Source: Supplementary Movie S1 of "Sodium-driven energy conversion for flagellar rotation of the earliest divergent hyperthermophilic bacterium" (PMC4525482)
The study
The authors grow the hyperthermophilic bacterium Aquifex aeolicus, whose genome carries most of the known bacterial flagellar genes, and examine its cells by electron and light microscopy. They also place its flagellar stator genes (motA, motB) in Escherichia coli to study how the motor works.

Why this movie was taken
It belongs to the first description of the behaviour of the living bacterium in liquid. Wild-type cells (strain VF5) were grown for 10 h at 85 °C without shaking, to low density (OD660 about 0.004). The culture medium with cells was put in a variable-temperature chamber, here at 85 °C, the optimal growth temperature. Single panel, phase contrast, 20× long-working-distance objective, CCD camera; no fluorescent marker or stain is described. Scale bar 30 µm. The frame interval, playback speed and total duration are not stated, and no clock is printed. The paper does not identify the individual dark or bright, ringed objects in the view.

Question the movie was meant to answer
What is the motile behaviour, if any, of A. aeolicus cells in liquid at 85 °C?

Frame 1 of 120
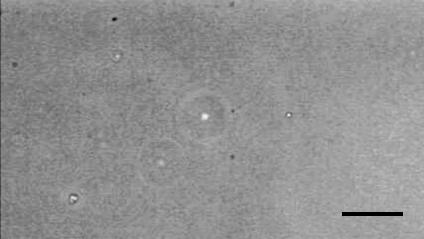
Aquifex aeolicus is a rod-shaped, hydrogen-oxidising bacterium a few micrometres long, suspended here in its own medium at its optimal growth temperature. Its genome encodes most of a flagellum. In better-studied bacteria, MotA and MotB form stators that let ions flow down their gradient across the inner membrane and push on the rotor, turning an external helical filament that propels the cell. Genes alone do not show that this machine is assembled and powered, so the movie asks whether living cells swim at 85 °C.

The culture is very dilute, and the frame holds only a few scattered small bodies with open liquid between them, so individual paths should be easy to follow. The compact bright or dark bodies are candidate cells, but none resolves into a clear rod, and some may be debris or specks on the optics. Those with wide rings probably lie out of the focal plane, so the suspension has depth and swimmers could move in and out of focus. Flagella are too thin to see here.

A single frame cannot show motility. Hot water is roughly a third as viscous as at room temperature, which makes Brownian jitter stronger, and convection can carry everything together. Swimming would show as sustained, independent paths.

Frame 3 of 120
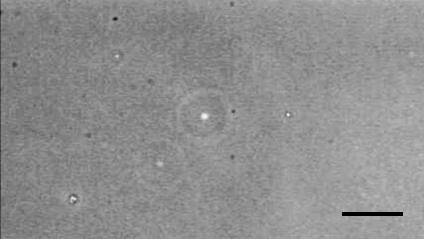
None of the candidate cells has made a directed run over these two frame intervals. The most displaced body, the faint bright one below the central ringed body, shifted by only about 1 µm, and most others moved less than that. The small shifts do not share one direction, which argues against strong bulk flow and fits Brownian jitter, although displacements this small are close to the measurement limit.

Two small dark bodies left of the central ringed body have become more distinct while staying nearly in place. They may be cells drifting vertically toward the focal plane, but video compression could also sharpen such faint objects.

This does not show that the flagellar motors are inactive. The interval is unstated and probably short, so even a swimming cell might cover little distance, and these near-stationary bodies could be non-motile cells or debris. A swimmer should separate from them over more frames by keeping a consistent heading.

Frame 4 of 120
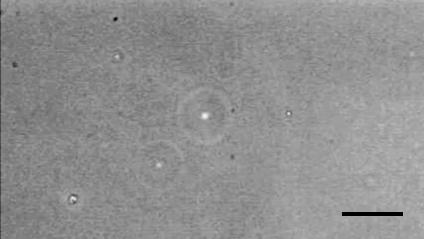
No candidate cell has begun a directed run in this interval, so thermal jitter still explains what is seen and flagellar propulsion remains undemonstrated. The faint bright body below the central ringed one, the small ringed body to its right and the dark body at the edge of its halo each moved by less than about 1 µm. The first moved opposite to the other two, so they are not simply being carried together by flow. Collisions with hot, low-viscosity water would produce such uncoordinated steps, whether these bodies are cells or debris.

The two dark bodies left of the centre, which had become more distinct, have now almost faded into the background. This weakens the earlier suggestion that they were drifting steadily into focus. They could be small cells jittering through the focal plane, but compression flicker is at least as likely, so their fading is not evidence of swimming.

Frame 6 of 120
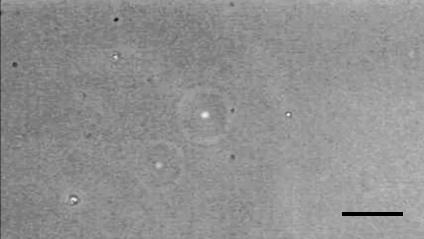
No candidate cell shows clear flagellar propulsion yet. The body with the most noticeable change, a small ringed one up and to the left of the central body, moved just under 1 µm leftward over two steps in the same direction. Its core became sharper and its surrounding ring less diffuse, so it probably also shifted in depth toward the focal plane. If it is a cell, this could be the start of slow swimming, but two small steps in one direction are common in Brownian motion. The other mobile bodies moved about 0.5 µm or less, without a shared heading.

The two faint dark bodies left of centre are visible again in essentially the same places. Their earlier fading was therefore more likely compression than cells moving through focus. Along with several dark spots that hold position, they are probably stuck to the chamber or are specks on the optics, and make useful references for real movement.

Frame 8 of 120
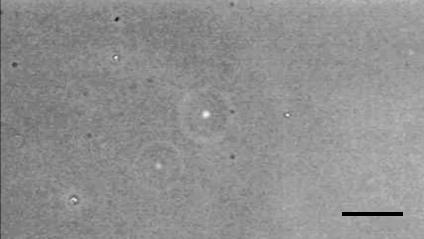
No candidate cell has sustained a directed run, so the resolved bodies still behave as expected for thermal jitter. The small ringed body up and left of the central one has almost stopped, and its core barely shifts. This weakens the earlier suggestion that it was beginning to swim slowly, since working flagella would be expected to keep pushing it along. The central body, the small ringed body to its right and the dark body at the halo's edge each moved by about 0.4–0.6 µm in different directions, which also argues against a shared current.

A faint ring near the left edge, below the dark spot there, is easier to see now, but it is not a newcomer. A weaker ring sat in the same place in the first frames, so it is more likely a suspended body lying well out of focus than a cell that has just swum in. Defocus spreads phase contrast into rings, so its identity cannot be read from its shape. It has shown no run.

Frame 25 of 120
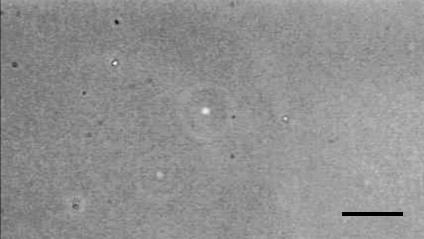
The suspended bodies are now being carried slowly by the liquid, but none has made a swimming run. The faint bright body below the central one has moved about 4.5 µm, while the two small ringed bodies, the lower-left ringed body and the dark body at the halo's edge have each moved about 2.5–3 µm, mostly in the same downward direction. The central body moved about 1.5 µm the opposite way. Convection differing with depth in the heated chamber could explain this. This corrects the earlier impression that there was no common motion, which jitter had hidden over shorter intervals.

Two dark spots, at the left and below the centre, have not moved, so the drift is not a stage shift. The faint dark pair left of centre also holds its exact place, which fits stuck bodies or specks on the optics. A third dark body, farther left and a little above the lower of the pair, has become persistently sharper while jittering, so it is probably suspended in the liquid. The faint ring near the left edge has slid only about 2 µm downward with the others, as a passive body would.

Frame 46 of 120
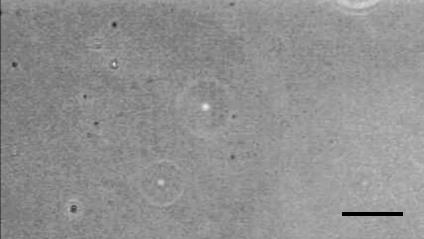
A candidate *A. aeolicus* cell is now swimming, the first sustained run in this movie. It entered at the left edge at frame 28 as a dark body and has travelled about 47 µm rightward in 18 frames, at a steady 2.7 µm per frame along a gently arched path. It is now approaching the dark spot and the ringed body at the upper left, which barely moved meanwhile. A shared current or Brownian jitter cannot easily explain this; the motion needs continuous propulsion. Flagellar motors are the likely source, probably driven by ions flowing through MotA/MotB stators, though no filament is visible. Interlaced video stretches the fast-moving body along its path, so its true length is uncertain.

Around frames 43–45 the swimmer lost its dark contrast and became a faint bright, ringed pattern, which fits a cell leaving the focal plane while still advancing. Swimming through depth fits free liquid better than gliding on a surface.

The slower bodies still drift: the one below centre moved down about 4 µm, and its ring became clearer and slightly tighter, consistent with a small change in focus. They may be non-motile cells or debris.

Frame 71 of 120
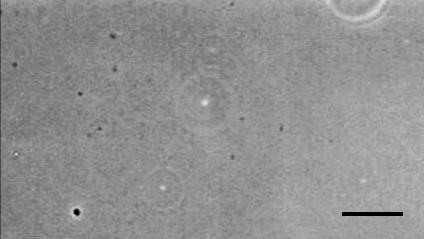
The same cell is still swimming. It faded at frame 46 but can be followed without a break past the upper left bodies and on above the central body, another 58 µm in 25 frames at about 2.3 µm per frame. The path is nearly straight and every step goes forward. Its neighbours only jitter or drift meanwhile, which rules out a shared current at their depths and points to self-propulsion, most likely by flagella too thin to resolve. A run this long without a pause suggests motors that keep turning in one sense.

The cell has gone from a dark body to a bright patch and then to a small bright spot inside a ring that widens steadily, from about 3.5 to 8 µm in radius. It is therefore probably climbing or diving at a slant through the liquid, always farther from the focal plane, so the measured speed in the image plane is a lower limit on its true speed.

The other bodies continue their slow drift: most shifted 2–6 µm, largely downward, while the central one went up. The upper ringed body turned from bright to dark, so brightness mainly reflects depth and cannot separate cells from debris.

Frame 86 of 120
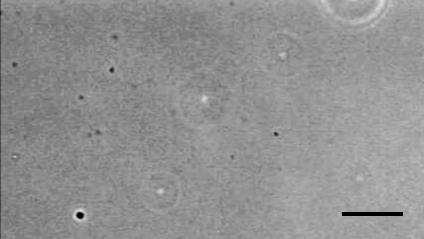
The swimmer is keeping up the run it began at the left edge, which makes flagellar propulsion more convincing. Since frame 71 it has gone about 35 µm further in the same direction, at roughly 2–2.5 µm per frame, bending only gently. Nearby bodies merely jitter or drift 1–4 µm, and the central one moves slowly upward, so no shared current explains it. Without inertia to coast on at this size, a cell must be pushed throughout, probably by motors that keep turning as ions flow through their stators. It has shown no stop or reversal over about 140 µm of path. Its ring has gone on widening, to about 11 µm in radius, so it is still moving away from the focal plane in the same sense rather than wandering in depth.

The dark body right of centre is upright at frame 71, tilts over the next few frames, lies sideways by frames 79–82 and is more compact at frame 86. This fits a rod-shaped cell about 3 µm long rotated by Brownian motion, since it moves too slowly for interlacing to distort it much. Having shifted only about 4 µm, it shows no sustained swimming here.

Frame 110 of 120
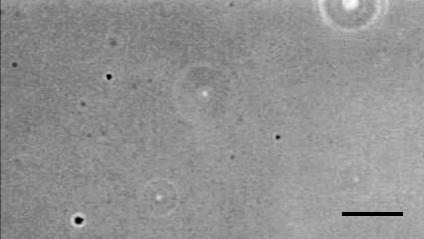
The swimmer has almost crossed the whole field and is only now being lost. It went about 46 µm further after frame 86, past the large ringed body at the upper edge, and can still be traced as a dimming, blurred spot until about this frame, some 25 µm short of the right edge. In all it swam about 185 µm in one run of about 82 frames, averaging 2.3 µm per frame without a visible stop or reversal. Its speed in the image plane fell from about 2.5 to 1.7 µm per frame after frame 92; it may be pitching more steeply through the liquid or pushing more weakly, and the frames cannot tell which. It probably fades because it is now too far from focus.

The remaining bodies moved only about 2–3.5 µm in 24 frames, mostly in the same direction as before, more than ten times slower than the swimmer. These are likely non-motile cells or debris in slow convection. The central body still goes the opposite way, and its ring is growing while that of the body below it shrinks, so the two also move oppositely in depth, as a circulating flow could produce. The upper dark body has become darker and sharply haloed, so it is also changing depth.

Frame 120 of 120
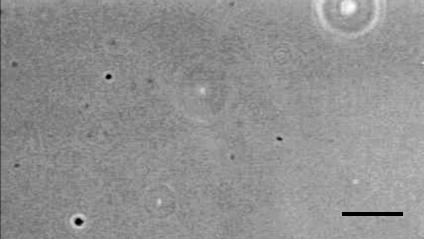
The movie ends with the visible bodies again carried passively, and no new swimming run can be followed. The central body moved about 2 µm upward while the ringed body below it moved a similar distance down, continuing the opposed drift expected of convection. These faster drifters cover about 0.2 µm per frame, so the swimmer was about ten times faster. The body near the left edge, bright at frame 71 and still at frame 96, now sharpens as a dark one while drifting down about 2 µm. It has passed through focus passively. A bright spot at the right edge has stayed put over the last few frames and shows no run.

The dark body right of centre changed from compact to lying sideways over about five frames, supporting slow tumbling of a non-swimming rod.

Overall, at least one cell swims at 85 °C in a long, smooth run, probably by flagella. If the playback matches ordinary video-rate recording (25–30 frames per second), 2.3 µm per frame would mean roughly 60–70 µm/s. The jitter of the passive bodies is about what micrometre-sized particles in water at 85 °C should show at that rate, which supports it. This movie cannot show the filament, the motor or the driving ion.

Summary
Aquifex aeolicus* swam at 85 °C in a long, directed run, and one swimmer could be followed. In related bacteria, ions flowing through MotA/MotB stators turn a rotor and its helical filament. Cells this small cannot coast, so a sustained run needs continuous thrust. Over frames 1–8, candidate cells mainly jittered, as Brownian motion predicts. By frame 25 a slow common drift had emerged, probably convection. The central body drifted opposite to most others, about 13 µm in all, while the body below it went about 19 µm the other way. The kymograph shows the lower-left body drifting steadily without a run and becoming strongly dark from about frame 70 as its depth changed.

One cell entered at the left edge at frame 28 and crossed almost the whole field, about 185 µm by frame 110. It averaged 2.3 µm per frame, starting near 2.7 and ending near 1.7. It changed from a dark body to a faint bright pattern at frames 43–46, then to a bright spot in an ever wider ring, and finally faded. No other run was found.

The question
The movie answers this partly. It shows directed swimming in liquid, about ten times faster per frame than the fastest drifters, with neighbours left behind. The best evidence is the unbroken track over frames 28–110; frames 1–25 and 112–120 show the passive background. The run was smooth and gently curved, with no stop or reversal seen.

The frame interval is unstated. Video-rate playback would give about 60–70 µm/s on average, and the passive bodies' jitter is about what micrometre-sized particles in water at 85 °C should show at that rate. Depth motion makes this a lower limit on the true speed if the rate is right. The motile fraction is uncertain, because passive bodies may be debris. Flagella are the likely engine, but filament, motor and driving ion are not visible. In *E. coli*, a mutant *A. aeolicus* MotA has been reported to support sodium-dependent motility (PMC7787011), which this movie cannot test. One temperature cannot show temperature dependence.

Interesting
1. Most visible bodies never swam. They could be debris, dead cells, or living cells without working motors. The body right of centre, about 3 µm long and turning gradually like a passive rod, suggests some are cells (moderate confidence). A heat-tolerant viability or DNA stain and flagellar counts by electron microscopy would separate these.

2. The swimmer did not visibly stop or reverse over about 82 frames, only about 3 s at video rate. The published genome reportedly lacks recognisable chemotaxis genes (not verified here), so motors may rarely switch direction (low confidence from one track). Long three-dimensional tracking in oxygen or hydrogen gradients would test for turns and steering.

3. The swimmer's ring widened steadily, suggesting a slanted, nearly straight course away from focus (moderate confidence). Most drifters whose depth could be judged changed appearance in the reverse order, from bright to dark, so the swimmer probably moved against their depth drift. This may explain its disappearance, though its slowing late in the run could be real. A faint ring at frame 120 near its frame 86 position is another body, since it was already there while the swimmer was still visible farther on. Holographic tracking with passive beads would separate swimming from convection and settling.

